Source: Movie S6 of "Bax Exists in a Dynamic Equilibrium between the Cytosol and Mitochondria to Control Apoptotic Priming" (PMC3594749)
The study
The authors use spinning-disk confocal imaging of living cultured cells, with photobleaching and photoactivation of fluorescently tagged proteins, to ask how proteins that promote or oppose apoptosis are distributed between the cytosol and mitochondria, and how survival signals from cell adhesion affect this.

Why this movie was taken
Bcl-XL is an antiapoptotic protein that can be found on the outer mitochondrial membrane. Mouse mammary epithelial cells (MECs) transiently express two markers: GFP-Bcl-XL (left panel), which shows where Bcl-XL is, and DsRed-mito (right panel), which labels mitochondria and serves as a control for movement of the mitochondria themselves. Both panels are greyscale and show the same field. A region of the cell is photobleached with the laser and fluorescence is then followed there (FRAP, fluorescence recovery after photobleaching). Images were taken every 5 s. No clock or scale bar is visible in the frames supplied.

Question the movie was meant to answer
After part of the cell is bleached, what happens over time to the GFP-Bcl-XL signal in that region, and how does it compare with the DsRed-mito signal?

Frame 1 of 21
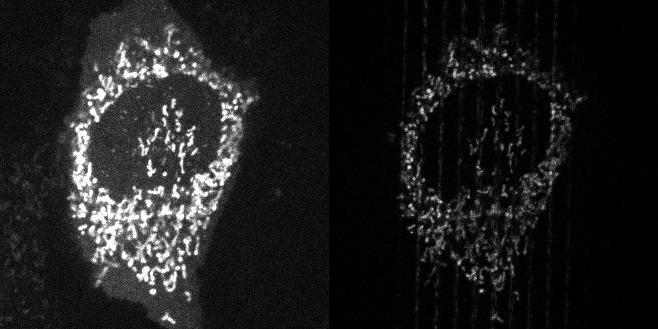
This mammary epithelial cell holds most of its GFP-Bcl-XL on mitochondria, with a smaller pool spread through the cytosol. Bcl-XL restrains Bax and Bak, whose pores in the outer mitochondrial membrane release cytochrome c and commit a cell to death. It is known to sit in that membrane by a hydrophobic C-terminal tail, and other work indicates that it can also return to the cytosol.

Here GFP-Bcl-XL outlines short rods and dots crowded around the nucleus, with a few lying above or below it, and the DsRed-mito pattern matches closely. The soluble pool appears as a faint haze filling the cytoplasm out to the cell edge, with a dim signal across the nuclear area too. The mitochondrial signal is close to saturation, so the display cannot give the true ratio of the two pools.

No region is dark in either marker, so this is probably the cell before bleaching. The bleach will ask whether mitochondrial Bcl-XL is fixed or in exchange. If unbleached molecules arrive from the cytosol, GFP should return on the same mitochondria. DsRed-mito, presumably confined to the matrix, should return only if mitochondria move in or fuse with unbleached ones. The cell is spread and its mitochondria are not collapsed, so nothing suggests that it is dying.

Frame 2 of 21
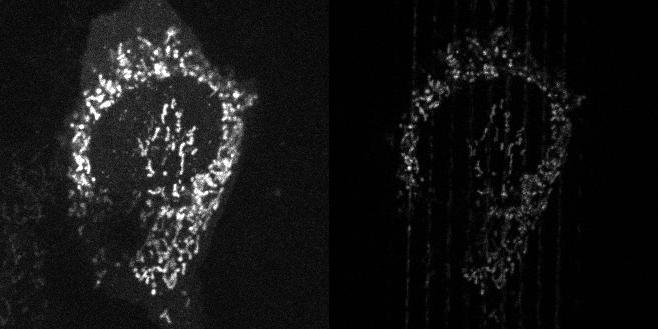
The laser has now bleached the perinuclear cytoplasm on one side of the cell, leaving its mitochondria with only faint residues of GFP-Bcl-XL. DsRed-mito is lost from the same place, and mitochondria elsewhere keep their shapes and positions, so the organelles were probably bleached in place rather than moved away.

The soluble GFP-Bcl-XL pool has also dropped well beyond the target: the haze in the nearby cell margin has lost roughly three quarters of its signal and the haze over the near side of the nucleus about a third, while the far end of the cell loses little. Freely diffusing molecules probably passed through the beam while it was on, leaving the cytosol most depleted near the target.

Unbleached mitochondria bordering the target also carry less GFP-Bcl-XL. Their DsRed-mito falls by a similar share, and a matrix protein cannot leave for the cytosol, so stray laser light explains this better than Bcl-XL already departing. Neither marker has visibly recovered yet, so this frame sets the baseline; any GFP return must draw on the remaining cytosolic and mitochondrial molecules.

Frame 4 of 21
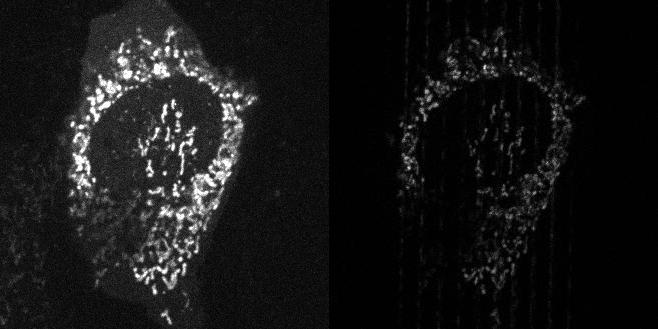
Bleached mitochondria are already regaining GFP-Bcl-XL. About 10 s on, a faint network of rods and threads has emerged across the target, slightly at first and more clearly by now, though still far dimmer than its unbleached neighbours. DsRed-mito shows no comparable return there, so bright mitochondria moving in cannot easily explain the gain, although this weak marker could miss a small recovery.

The soluble pool has also begun to even out, with haze returning around the bleached mitochondria and in the adjacent cell margin. Bright cytosolic molecules are probably diffusing in and then joining the outer membrane. Recovery scattered through the target, rather than advancing only from its border, fits this better than spread along connected outer membranes. GFP recovering spontaneously from a reversible dark state could still contribute to so early a rise.

Unbleached mitochondria remain bright, so any loss from them is not yet clear.

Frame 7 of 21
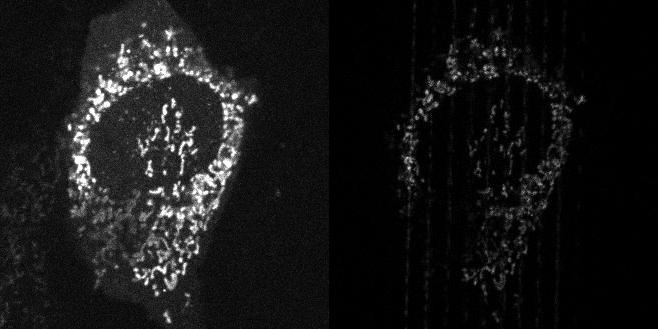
Bleached mitochondria keep gaining GFP-Bcl-XL: over these 15 s, rods and threads across the whole target brighten steadily, and by 25 s after the bleach they have regained about a quarter of what they lost, judged against the rest of the cell. They remain much dimmer than unbleached mitochondria. DsRed-mito stays dark there, and the bright mitochondria at the border shift only slightly, so matrix mixing by fusion or organelle movement still does not explain the gain.

The soluble pool refills at the same time: haze in the cell margin beside the target, well away from any mitochondrion, rises by about a third. The cytosol and the mitochondria are therefore recovering together, so the curve does not show whether diffusion, entry into the outer membrane or exit from it sets the pace. Bleached Bcl-XL is probably leaving as bright molecules arrive. Other work describes such retrotranslocation, but loss of dark molecules cannot be seen here. The continued rise makes rapid dark-state recovery a less likely sole cause, without excluding a contribution.

Unbleached mitochondria show no clear loss, but near-saturation could hide a modest one.

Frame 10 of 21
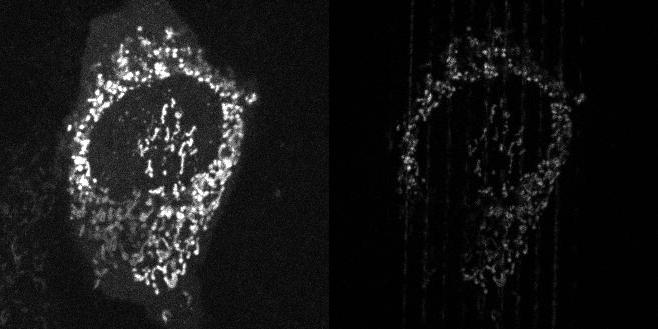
Bleached mitochondria keep taking up GFP-Bcl-XL, but slowly. Over another 15 s their rods and threads become modestly brighter and more continuous across the target. About 40 s after the bleach they have regained roughly a third of the lost signal, are still much dimmer than unbleached mitochondria, and show no plateau. DsRed-mito remains dark there, and the bright bordering mitochondria have not advanced into the target. The faint mitochondria of what is probably a neighbouring, low-expressing cell do not brighten in parallel, which argues against a focus or display change.

If total Bcl-XL on mitochondria is steady, bright molecules can settle only as fast as bleached ones leave, so the gradual rise suggests residence on the membrane for tens of seconds or longer. The cytosol beside the target is also still refilling, so bleached molecules lingering there, and a slow supply of bright ones, probably stretch the curve. Unbleached mitochondria, the probable source of replacement molecules, still show no clear loss.

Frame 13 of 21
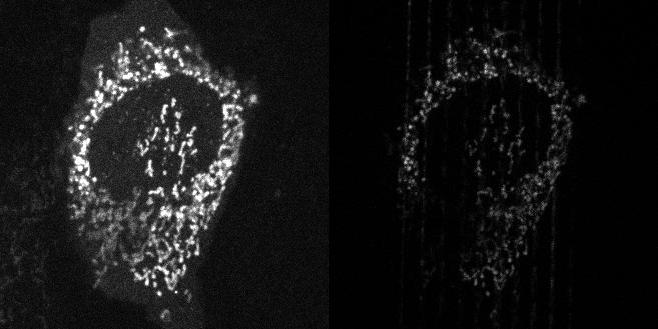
The bleached mitochondria are still gaining GFP-Bcl-XL, though more slowly. The last frame is slightly dim throughout, in the neighbouring cell too, which masks the rise to the eye; measured against the rest of the cell, recovery moves from about 32% to 37% of the lost signal over these 15 s, with no plateau. The regained GFP still marks rods and threads across the target, and DsRed-mito remains dark there about 55 s after the bleach.

These mitochondria are still well below their unbleached neighbours. The bleach removed roughly a third of the cell's GFP, so complete mixing should leave both groups similarly bright at a clearly lower level than at the start. The remaining gap means that much Bcl-XL has not yet exchanged, and some molecules may stay on the membrane for minutes. In other cells, bound BH3-only proteins such as tBid and Bim slow Bcl-XL's release from mitochondria (PMC9613888), so such partners could hold it here. Bleached molecules re-entering from the cytosol could also blunt the recovery. Unbleached mitochondria show no clear loss and keep their arrangement, so organelle mixing still contributes little.

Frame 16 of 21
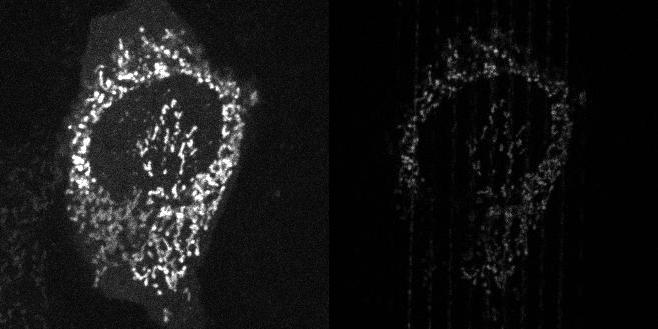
The bleached mitochondria are still exchanging Bcl-XL, slowly but steadily. Over these 15 s their rods and dots stand out better from the surrounding haze, and against the rest of the cell recovery climbs from about 37% to 42% of the lost signal, nearly the same gain as in the previous interval. About 70 s after the bleach there is no plateau, but the bleached mitochondria remain clearly dimmer than the rest, so a large share of their Bcl-XL has probably not yet been replaced.

The boundary with unbleached mitochondria stays sharp, and bleached mitochondria lying close to bright ones gain no obvious advantage over those deep in the target. Lateral spread through shared outer membranes is therefore probably minor, and delivery through the cytosol remains the better explanation.

DsRed-mito still shows no return in the target. Its signal on unbleached mitochondria has faded by about a fifth since just after the bleach, making a small matrix exchange harder to exclude, but those mitochondria largely keep their positions.

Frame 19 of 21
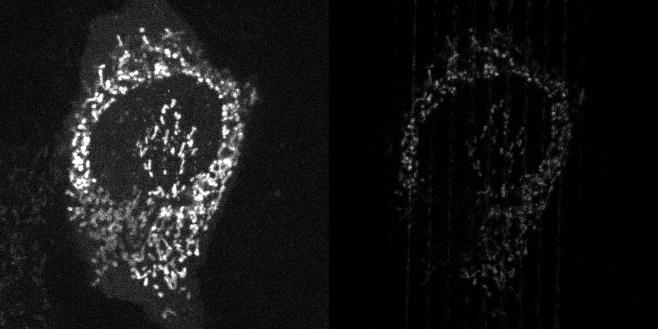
GFP-Bcl-XL exchange onto the bleached mitochondria continues at a falling pace. Over these 15 s recovery rises from about 42% to 46% of the lost signal, a gain hard to see by eye but steady when compared with the rest of the cell. About 85 s after the bleach the mitochondria remain clearly dimmer than unbleached ones, so recovery is partial: one fraction of Bcl-XL has been replaced within tens of seconds, while another probably stays membrane-bound for minutes or longer. Dark molecules recycling through the cytosol may also hold the level down.

Mitochondria still wriggle locally. A few bright ones at the border shift slightly, and dots beside the nucleus begin to line up as a curved thread just outside the target, so gains at the very edge are unreliable; the recovered signal deep inside is not explained this way. DsRed-mito remains absent there, though its fading elsewhere weakens this control.

Mitochondria beside the target do not dim. At the far end of the cell, mitochondria and haze have instead fallen by roughly a tenth or more since shortly after the bleach, while the neighbouring cell has changed little. That would fit distant mitochondria supplying Bcl-XL through a shared soluble pool, although a small local focus change could contribute.

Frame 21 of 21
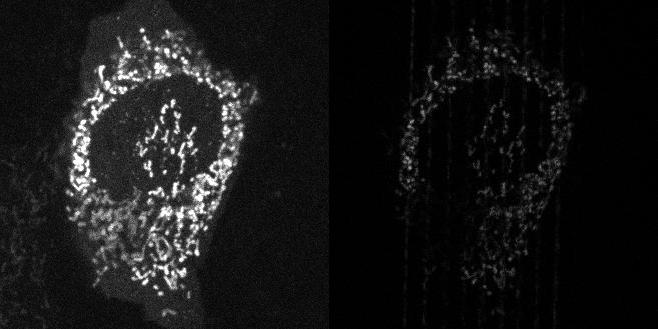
GFP-Bcl-XL on the bleached mitochondria gains only a little over these last 10 s, and part of the final brightening is shared by the whole field. About 95 s after the bleach, recovery stands at roughly half of the lost signal relative to the rest of the cell, slowing but not yet flat. The rods and threads remain clearly dimmer than unbleached mitochondria, while DsRed-mito has still not returned across the target.

Taken together, the movie shows partial GFP-Bcl-XL recovery on mitochondria whose matrix marker stays bleached. The rise fits a half-time near 30 s toward a level a little above half, so the simplest account is that about half of the membrane-bound Bcl-XL swaps with a mobile cytosolic pool within tens of seconds, while the rest is held much longer. Near-saturation before the bleach makes that fraction an upper estimate. The haze near the target is now about as bright as at the far end, so a depleted local cytosol no longer easily explains the gap. Exit into the cytosol is inferred; the lower signal at the far end of the cell is compatible with it but not proof.

Mitochondria keep rearranging locally, and one group just outside the target, beside the nucleus, now forms a clear ring, without filling the bleached area.

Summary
Bcl-XL guards the outer mitochondrial membrane against pore formation by Bax and Bak. In this mammary epithelial cell, most GFP-Bcl-XL sits on mitochondria around the nucleus, with a smaller soluble pool in the cytosol (frame 1, 0 s). By 5 s the laser has darkened GFP-Bcl-XL and DsRed-mito on one side of the nucleus, removing roughly a third of the cell's GFP, and the soluble pool has dimmed beyond the target, probably because diffusing molecules crossed the beam. By 15 s GFP reappears on bleached mitochondria throughout the target. Measured against the rest of the cell, it regains about a quarter of the loss by 30 s, a third by 45 s and nearly half by 100 s, with a half-time near 30 s; the rise slows but does not stop. Haze near the target refills over the same period until it matches the far end of the cell. The mitochondria remain clearly dimmer than unbleached ones, and DsRed-mito does not visibly return. The simplest account is that about half of the membrane-bound Bcl-XL exchanges with the cytosol within tens of seconds, while the rest stays much longer. Release from the membrane is inferred, not seen. Mitochondria wriggle locally but do not refill the target, and the cell shows no sign of dying.

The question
GFP-Bcl-XL recovers partially on bleached mitochondria, while DsRed-mito shows no visible recovery. Frame 1 gives the starting state and frame 2 the bleach; frames 4, 7 and 10 show the main rise, and frames 13 to 21 the slower, still incomplete late phase. Recovery equal at the edge and deep in the target, without a matching matrix signal, argues that Bcl-XL molecules arrived rather than bright mitochondria. The movie answers the qualitative question clearly. It answers less surely how much and how fast: mitochondria were near saturation before the bleach, so half is an upper estimate; DsRed-mito is weak and fades; some soluble GFP was bleached; and this is one cell. The far end of the cell loses roughly a tenth of its GFP while a neighbouring cell does not, which is compatible with distant mitochondria giving up Bcl-XL but does not prove exit to the cytosol.

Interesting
1. Bleached mitochondria stay dimmer although the haze near the target has caught up with the far end of the cell. Some Bcl-XL may be held by partners. In other cells, BH3-only proteins slow its release, a groove mutant with impaired BH3 binding exchanges faster, and exchange stays rapid without Bax and Bak (PMC9613888). The gap is clear; its cause in this cell is uncertain. Longer, fade-corrected FRAP comparing normal and groove-mutant Bcl-XL in these cells would test this.

2. The border between bleached and unbleached mitochondria stays sharp in both markers. Most mitochondria may be separate short units that rarely fuse within 95 s, possibly influenced by Bcl-XL overexpression. I am moderately sure of little mixing, much less of the cause. Matrix photoactivatable GFP, compared across Bcl-XL levels, would show fusion directly.

3. Haze over the nucleus dims after the bleach, by about a third near the target and little on the far side. It may be cytosol above and below the nucleus, nuclear Bcl-XL, or out-of-focus glow from the mitochondria that were bleached. The dimming is clear, its source is not. Optical sections with a nuclear marker, then bleaching only the nucleus, would separate these.

